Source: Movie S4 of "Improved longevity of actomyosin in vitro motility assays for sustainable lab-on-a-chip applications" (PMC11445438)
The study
The authors use purified rabbit skeletal muscle proteins, no cells. Heavy meromyosin (HMM, a myosin motor fragment) is adsorbed to silanized glass, and fluorescent actin filaments are propelled over it by ATP. They ask what limits how long such assays work.

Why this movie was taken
It compares two ways of running the assay in a plastic microfluidic slide. Top row: chamber sealed with vacuum grease. Bottom row: chamber with assay solution continuously supplied by a syringe pump (0.2 µl/min). Columns, left to right: about 0, 4, 7 and 8 h after adding assay solution. Greyscale signal is rhodamine-phalloidin, which labels actin filaments; the assay solution contained an extra 2 nM labelled filaments and a glucose oxidase-based oxygen scavenger. Widefield fluorescence, 63x oil objective, 24–25 °C. Each panel is a separate recording at about 5 frames per second, played 4 times faster; the printed clock runs 0.0–19.8 s. Scale bar 20 µm.

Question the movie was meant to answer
How do the appearance and movement of the labelled actin compare between the two conditions and across the time points?

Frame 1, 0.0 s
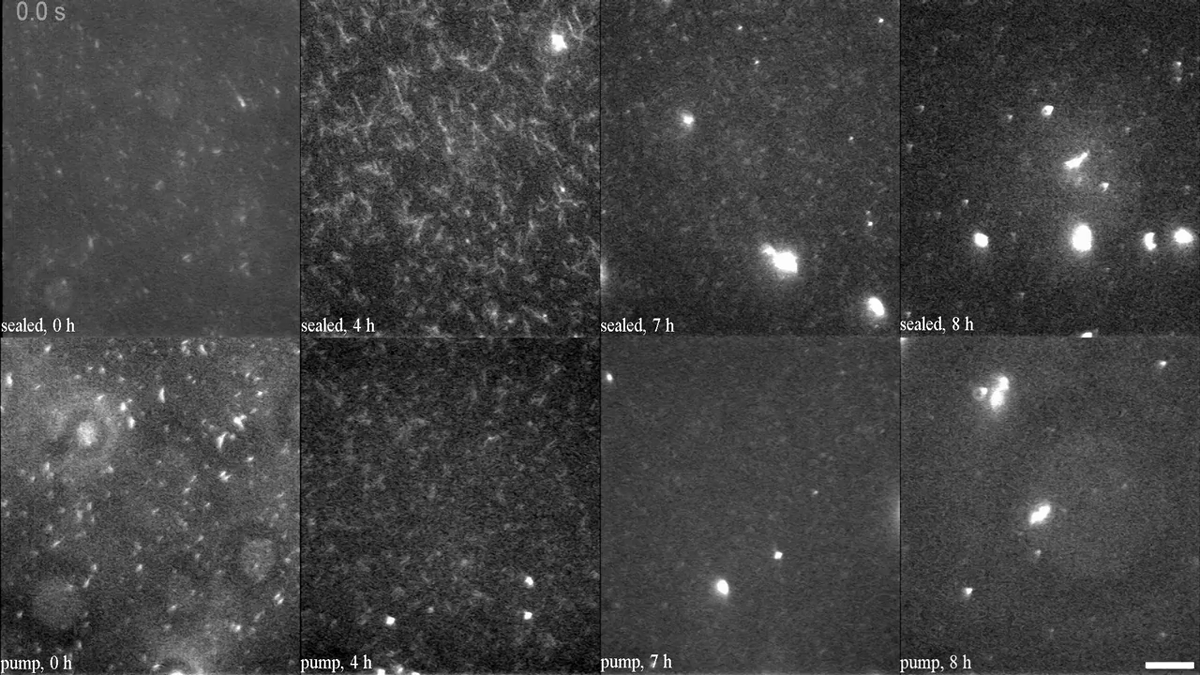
Here, HMM motors lie on silanized glass. Each motor head binds actin, hydrolyses ATP and makes a power stroke, so a filament touching many heads should glide until ATP runs low or the motors or actin fail. Rhodamine-phalloidin both marks and stabilizes the filaments. The comparison asks whether renewing the solution, which brings in ATP and scavenger and carries away products, preserves this machinery longer than sealing it in. Glucose oxidase with catalase is known to turn glucose into gluconic acid and lower pH [PMC8124146], so acidification is a candidate problem alongside ATP loss.

At 0 h both chambers hold separate, mostly short filaments, sparse and faint when sealed, brighter and more numerous with the pump. By 4 h the sealed surface carries a dense mat of longer, wavy filaments, probably recruited from the extra actin in solution, while the pumped surface has fainter, shorter ones. At 7 and 8 h much of the signal sits in compact bright clumps, probably aggregated actin. Faint specks that could be short filaments still lie between them at 7 h, most clearly when sealed. Flow has therefore not obviously preserved the filaments, although display scaling may differ between recordings, so brightness is a weak guide to actin amount. One frame cannot show which filaments are gliding.

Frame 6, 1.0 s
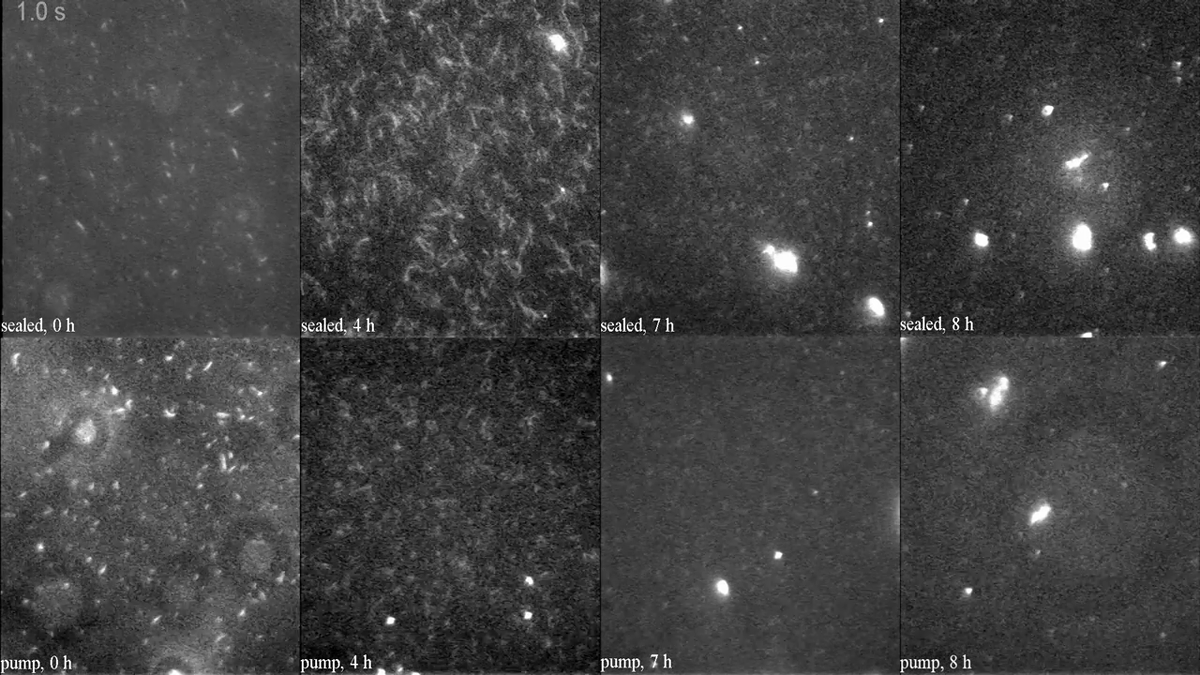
HMM motors are propelling actin in both 0 h chambers: separate filaments shift and turn over this second without a shared drift, as expected when each follows its own path over randomly placed motors rather than being carried by flow. One sealed-chamber filament swings its axis as it advances, probably as its leading tip binds new heads.

At 4 h the motors still work in both chambers. In the sealed mat, curved filaments lengthen, bend and change outline within fractions of a second while the nearby clumps stay fixed. Its label pattern spreads outward in all directions in proportion to time, at about 7 µm/s, as gliding filaments would do and thermal wobble would not. The fainter pumped filaments spread the same way at about 6 µm/s, although single paths are hard to follow.

At 7 h the clumps stay put, but faint short specks between them also travel in all directions, at about 4 µm/s, in both chambers. HMM is therefore still moving small filaments there, more slowly. At 8 h no travelling filaments can be resolved around the fixed clumps, which may mean failed motors, lost filaments or both.

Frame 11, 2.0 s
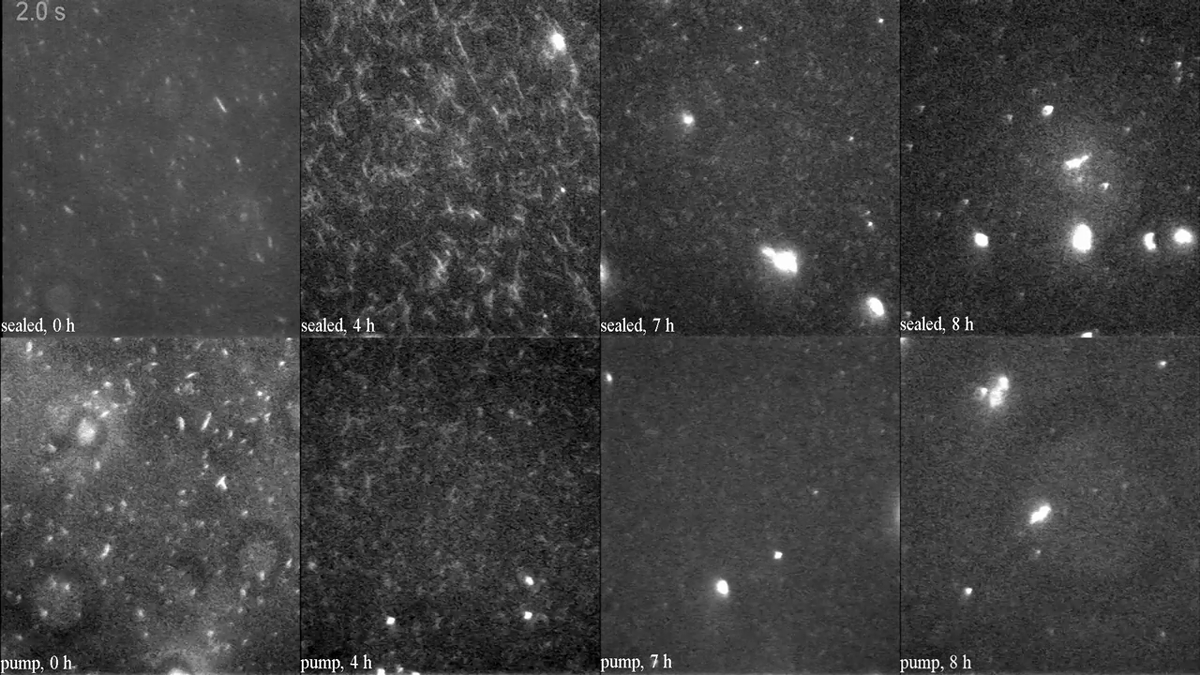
HMM motors in the sealed 0 h chamber carry one filament around a tight bend. It advances about its own length while curving into a shallow U, then straightens along a new axis. The body follows the curve instead of pivoting rigidly, which strengthens the case for gliding: the leading tip probably sets the route by catching heads ahead, and heads along the rest drive it after. Pumped 0 h filaments also keep moving in separate directions.

The sealed 4 h mat reorganizes almost completely within this second. From about 1.6 s, filaments meet at a few brighter, star-like spots, while others extend into longer, straighter lines. Motors probably drive them across one another, adding label where they overlap; lasting bundles are possible, but the spots are too new to tell. The pumped 4 h filaments still shift faintly.

At 7 and 8 h the clumps remain anchored, with at most slight shifts of protruding parts, perhaps Brownian wobble of loosely held ends.

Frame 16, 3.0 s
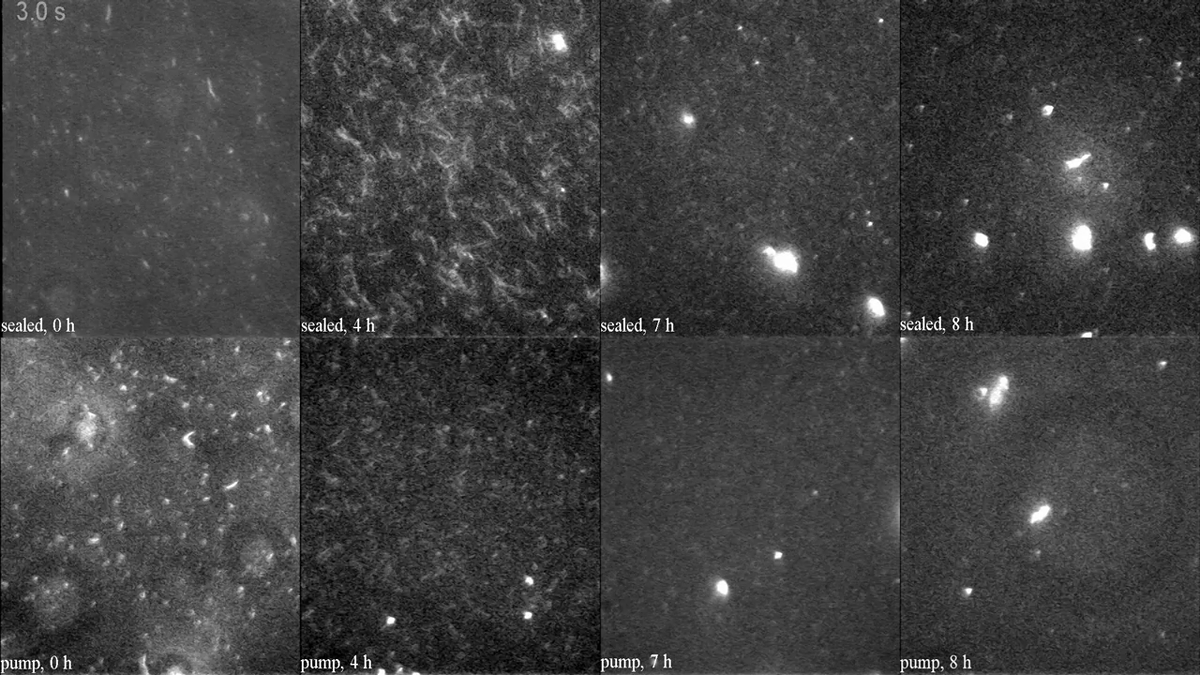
HMM keeps driving the sealed 0 h filament already followed. It glides close to one body length almost along its own axis, continuously and with only a slight bend, so many heads are probably still cycling with ATP beneath it.

Two pumped 0 h filaments run into each other. They start as separate rods, touch at about 2.8 s and form a sharp V at 3.0 s, which could be mistaken for one buckled filament. Beside them, a compact, kinked shape resolves into a straight rod and a smaller piece that moves away, so it was probably also filaments overlapping. Such meetings are expected when many filaments glide on independent courses over the same motor bed.

In the sealed 4 h mat, the brightest star-like spot from before breaks up within about 0.6 s into loose strands, favouring temporary crossing over lasting bundling. A lower cluster stays put while its strands rearrange, and a short thick strand persists elsewhere, so some local sticking or bundling remains possible. Pumped 4 h filaments still flicker too faintly to track singly.

The 7 and 8 h clumps remain anchored.

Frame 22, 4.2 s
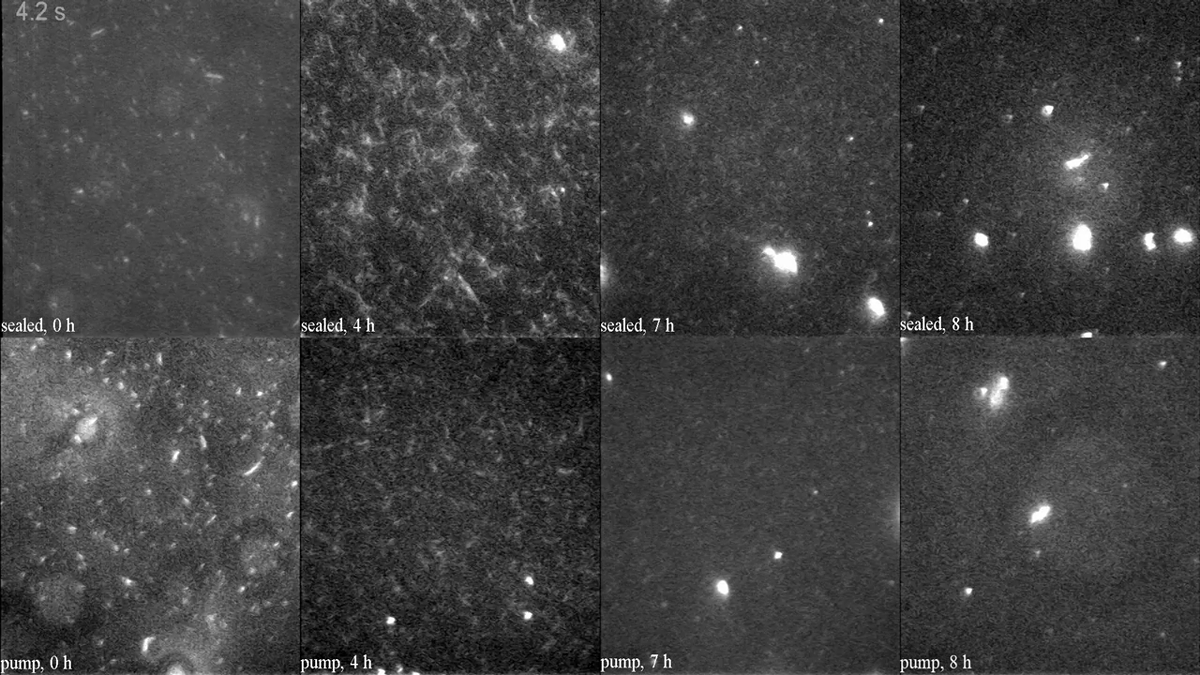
HMM motors keep turning over ATP in both fresh chambers. The sealed 0 h filament we have followed rounds a tight bend: it shortens to little more than half its length by about 3.8 s, then draws out along a new axis, ending less than a body length from where it began. Its leading tip has probably caught heads on a new course, with the rest following. In the pumped chamber, the sharp V comes apart within about half a second into two rods that move off separately, so it was two filaments meeting. The brief contact neither joined nor stopped them. A third rod nearby advances roughly along its own axis.

In the sealed 4 h mat, the lower cluster keeps a bright point through most of the interval while its strands change. A curved strand beside it retracts or breaks up, and straighter strands then splay from its apex. Some actin there is probably held by inactive, tightly bound heads or a small aggregate while active heads push the free parts. A thick strand elsewhere disperses, again favouring temporary overlap. The pumped 4 h filaments still shift, faintly.

The 7 and 8 h clumps remain anchored.

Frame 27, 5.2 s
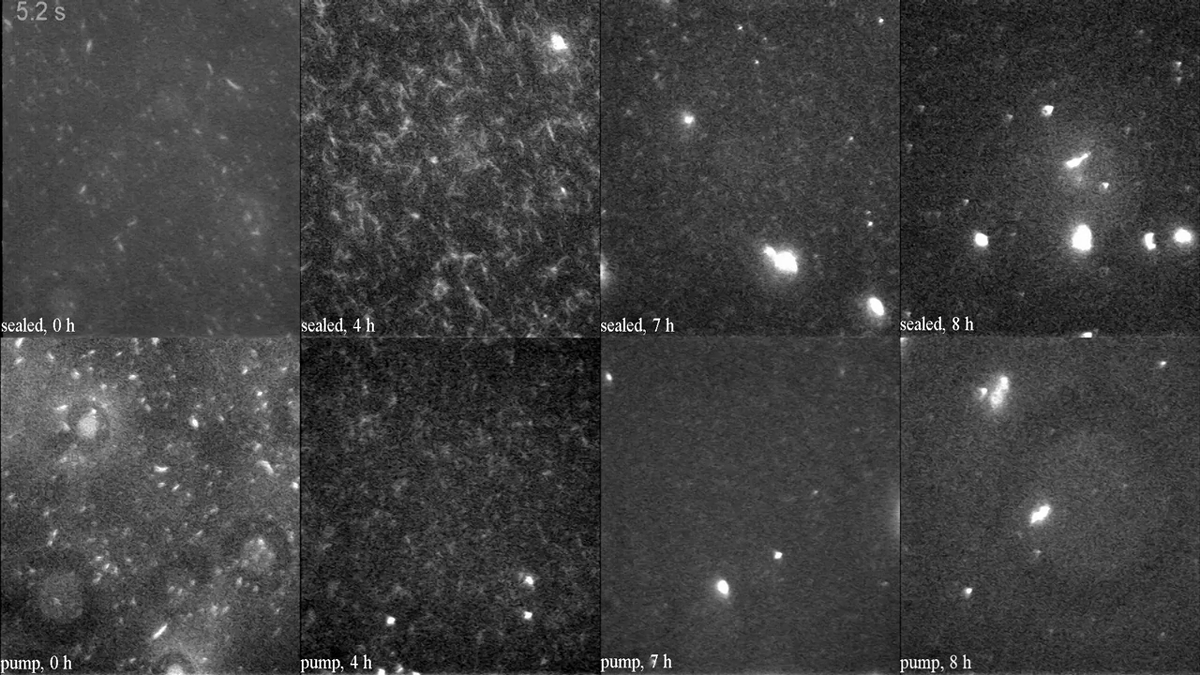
HMM motors keep actin gliding in both fresh chambers. The followed sealed 0 h filament advances about one body length while its axis rotates, so its earlier swing led into renewed travel. Pumped filaments diverge: one near the chamber's lower edge turns and moves off as a straight rod, while another advances slightly and draws into a compact spot, perhaps by curling or losing contact at one end.

In the sealed 4 h mat, the strands splaying from the lower cluster's apex bow into an arch, which then opens at the top; one side gathers into a tuft while the other stays a separate arm. The apex was therefore at most a temporary hold, released perhaps as motors pushed the strands apart. A central tangle also loosens, whereas two compact points appear late and persist, possibly folded actin or small aggregates landing from solution. Thermal bending may add to the motion.

Pumped 4 h filaments remain too faint to follow; the main 7 and 8 h clumps stay anchored.

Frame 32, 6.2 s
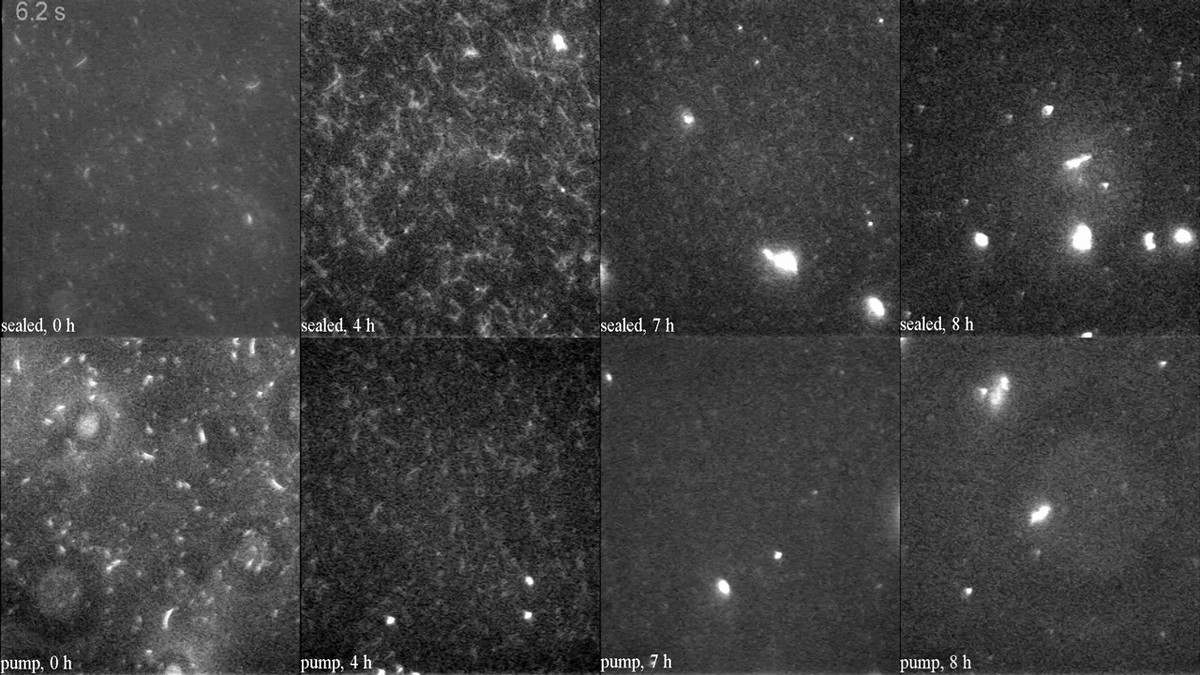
HMM motors are still gliding actin in both fresh chambers. The followed sealed 0 h filament moves forward while its axis turns, passing through a slight curve rather than swinging as a rigid rod, so heads along it probably still hold it on its path. In the pumped chamber, a compact spot opens into a straight rod, probably as motors pull a curled or end-held filament flat, and the filament near the lower edge bows into an arc as it advances.

In the sealed 4 h mat, the strands around the lower cluster disperse and its bright core fades, so that hold was temporary. Nearby, a tangle draws out and gathers into a hooked tuft within about 0.8 s, and a new star-like junction forms centrally. Two small points stay fixed as strands rearrange around them, favouring stuck aggregates, whereas two others vanish within a few tenths of a second, suggesting brief folds or crossings.

Pumped 4 h filaments remain faint and mobile. The larger pumped 7 h clump begins to shift by about half a micrometre at the end of the interval, so its hold on the surface may be loosening; the other late clumps have not moved.

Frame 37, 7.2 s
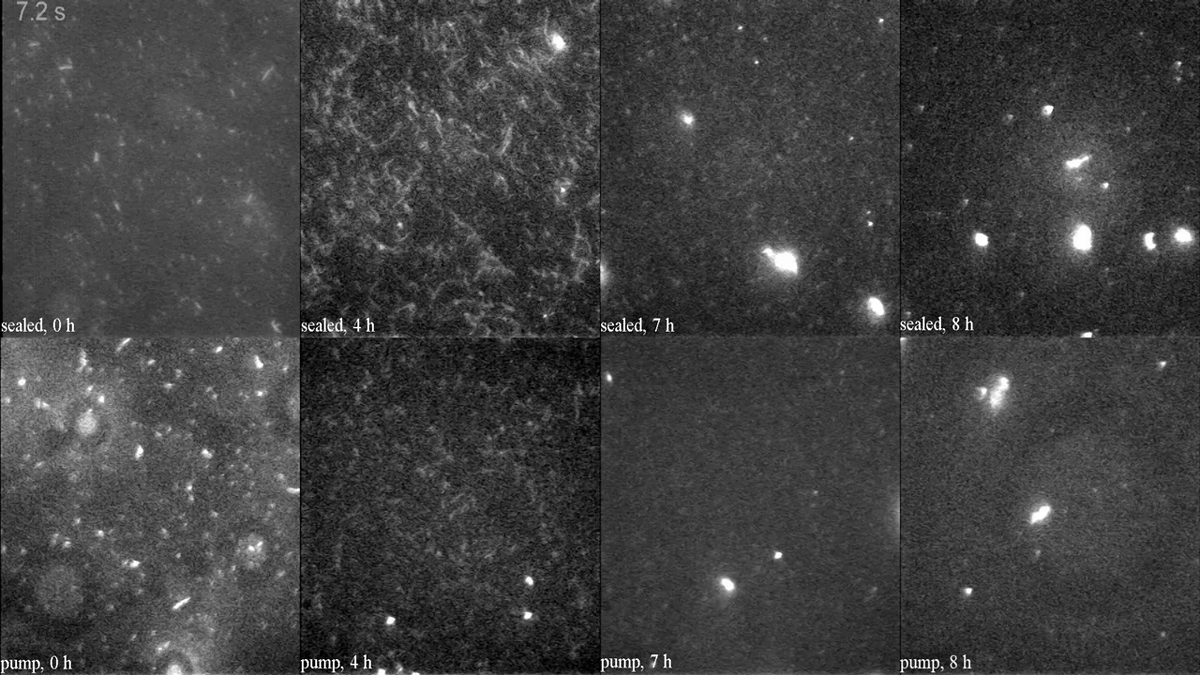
HMM motors are still gliding actin in both fresh chambers. The followed sealed 0 h filament moves on about a body length while its axis tilts. In the pumped chamber, the bowed filament near the lower edge straightens within about 0.4 s and advances as a rod, so its bend was a turn or brief buckle the motors resolved.

In the sealed 4 h mat, the central junction loops and forks, then becomes one thick strand by about 6.8 s that lasts to the end of the interval. Neighbouring filaments have probably aligned side by side; this outlasts most crossings, but is too brief to prove bundling. The hooked tuft loosens around a point that stays fixed, favouring local sticking there. Farther in, a long straight strand extends from a splayed tuft, perhaps drawn out by motors from a partly held end.

Pumped 4 h filaments remain faint and mobile. The larger pumped 7 h clump moves by nearly 2 µm and starts to rotate, while its neighbour stays put. It has probably let go of the surface over part of its contact, and motors, flow or Brownian motion could now be moving it; the other late clumps hold.

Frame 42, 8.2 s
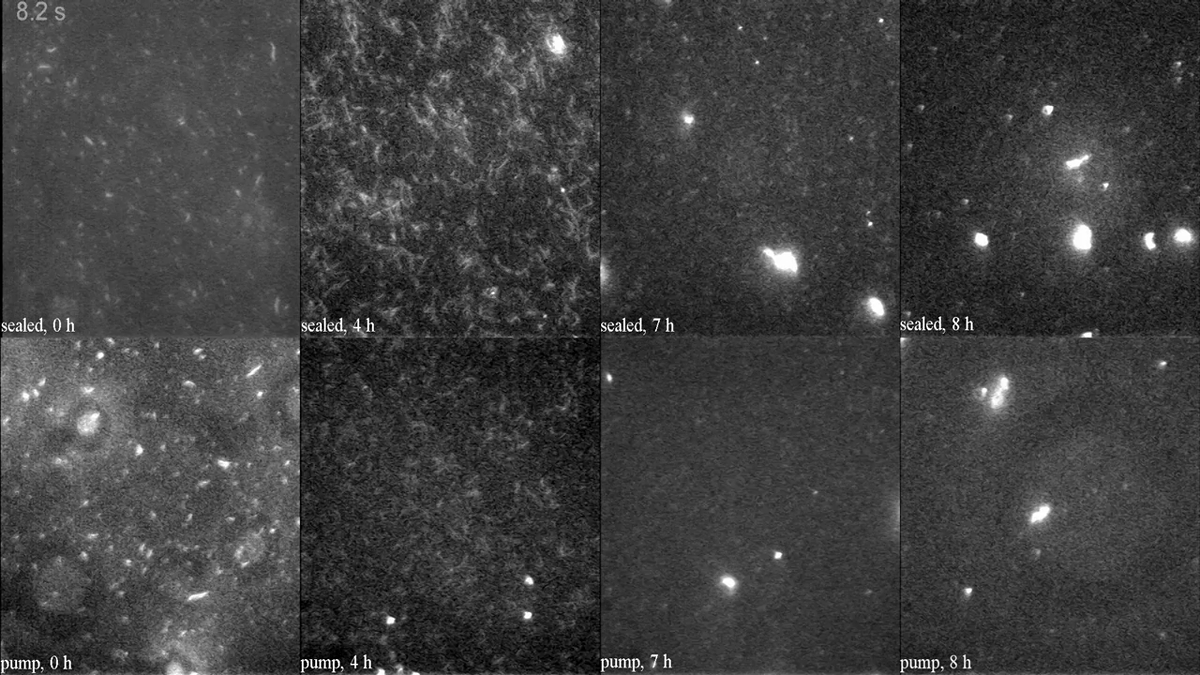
HMM motors are still propelling actin in both fresh chambers. The followed sealed 0 h filament advances about a body length while turning steadily onto a new axis. In the pumped chamber, the rod near the lower edge also moves on about its length as its axis flattens, and a compact spot near the top opens into a straight rod over roughly half a second, much as an earlier one did.

In the sealed 4 h mat, the thick central strand thins, frays and is gone by about 7.8 s, so its filaments were only briefly aligned, not lastingly bundled. To its left, strands gather into a bright arch that straightens and then loosens into a tangle. The point within the former hooked tuft stays fixed while a long strand trails from it and shifts, so actin is probably anchored there, perhaps by inactive heads, with its free part still driven or bending thermally.

Pumped 4 h filaments remain faint and mobile. The larger pumped 7 h clump keeps moving, by about 1 µm along a curve, and keeps rotating counterclockwise, so its shift was not a passing wobble. The upper pumped 8 h clump flexes slightly in place, probably Brownian wobble of loosely attached actin; the other late clumps essentially hold.

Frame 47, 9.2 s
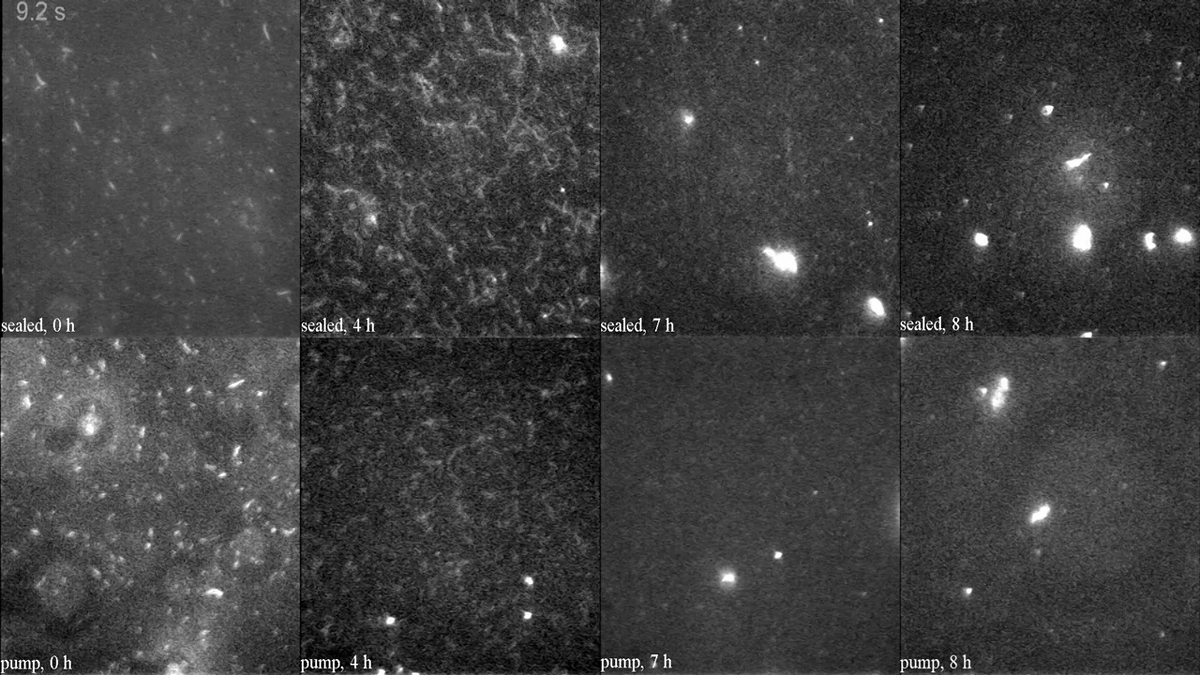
HMM motors are still propelling actin in both fresh chambers. One sealed 0 h filament near the lower edge swings from upright to nearly flat within about 0.6 s, then stays on that axis, as expected if its leading tip caught heads on a new course. The pumped rod near the lower edge glides on and bows into an arc again, so its straight and bent phases alternate without stopping it.

In the sealed 4 h mat, the tangle on the left side opens into crossing strands, then gathers by about 9.0 s into a bright spot with a curved strand arching from it. Active heads have probably pushed filaments together or folded them against a local hold, but two frames cannot show lasting aggregation. Above it, strands align into a wavy line that lasts about 0.4 s.

The pumped 4 h filaments remain faint, though a thin curved one is now discernible, so longer actin is not confined to the sealed chamber. The larger pumped 7 h clump travels nearly 2 µm farther along its curve while its long axis turns through about 30°. The path and rotation curve the same way, as if it swings about a tether. The upper pumped 8 h clump flexes slightly; the other late clumps essentially hold.

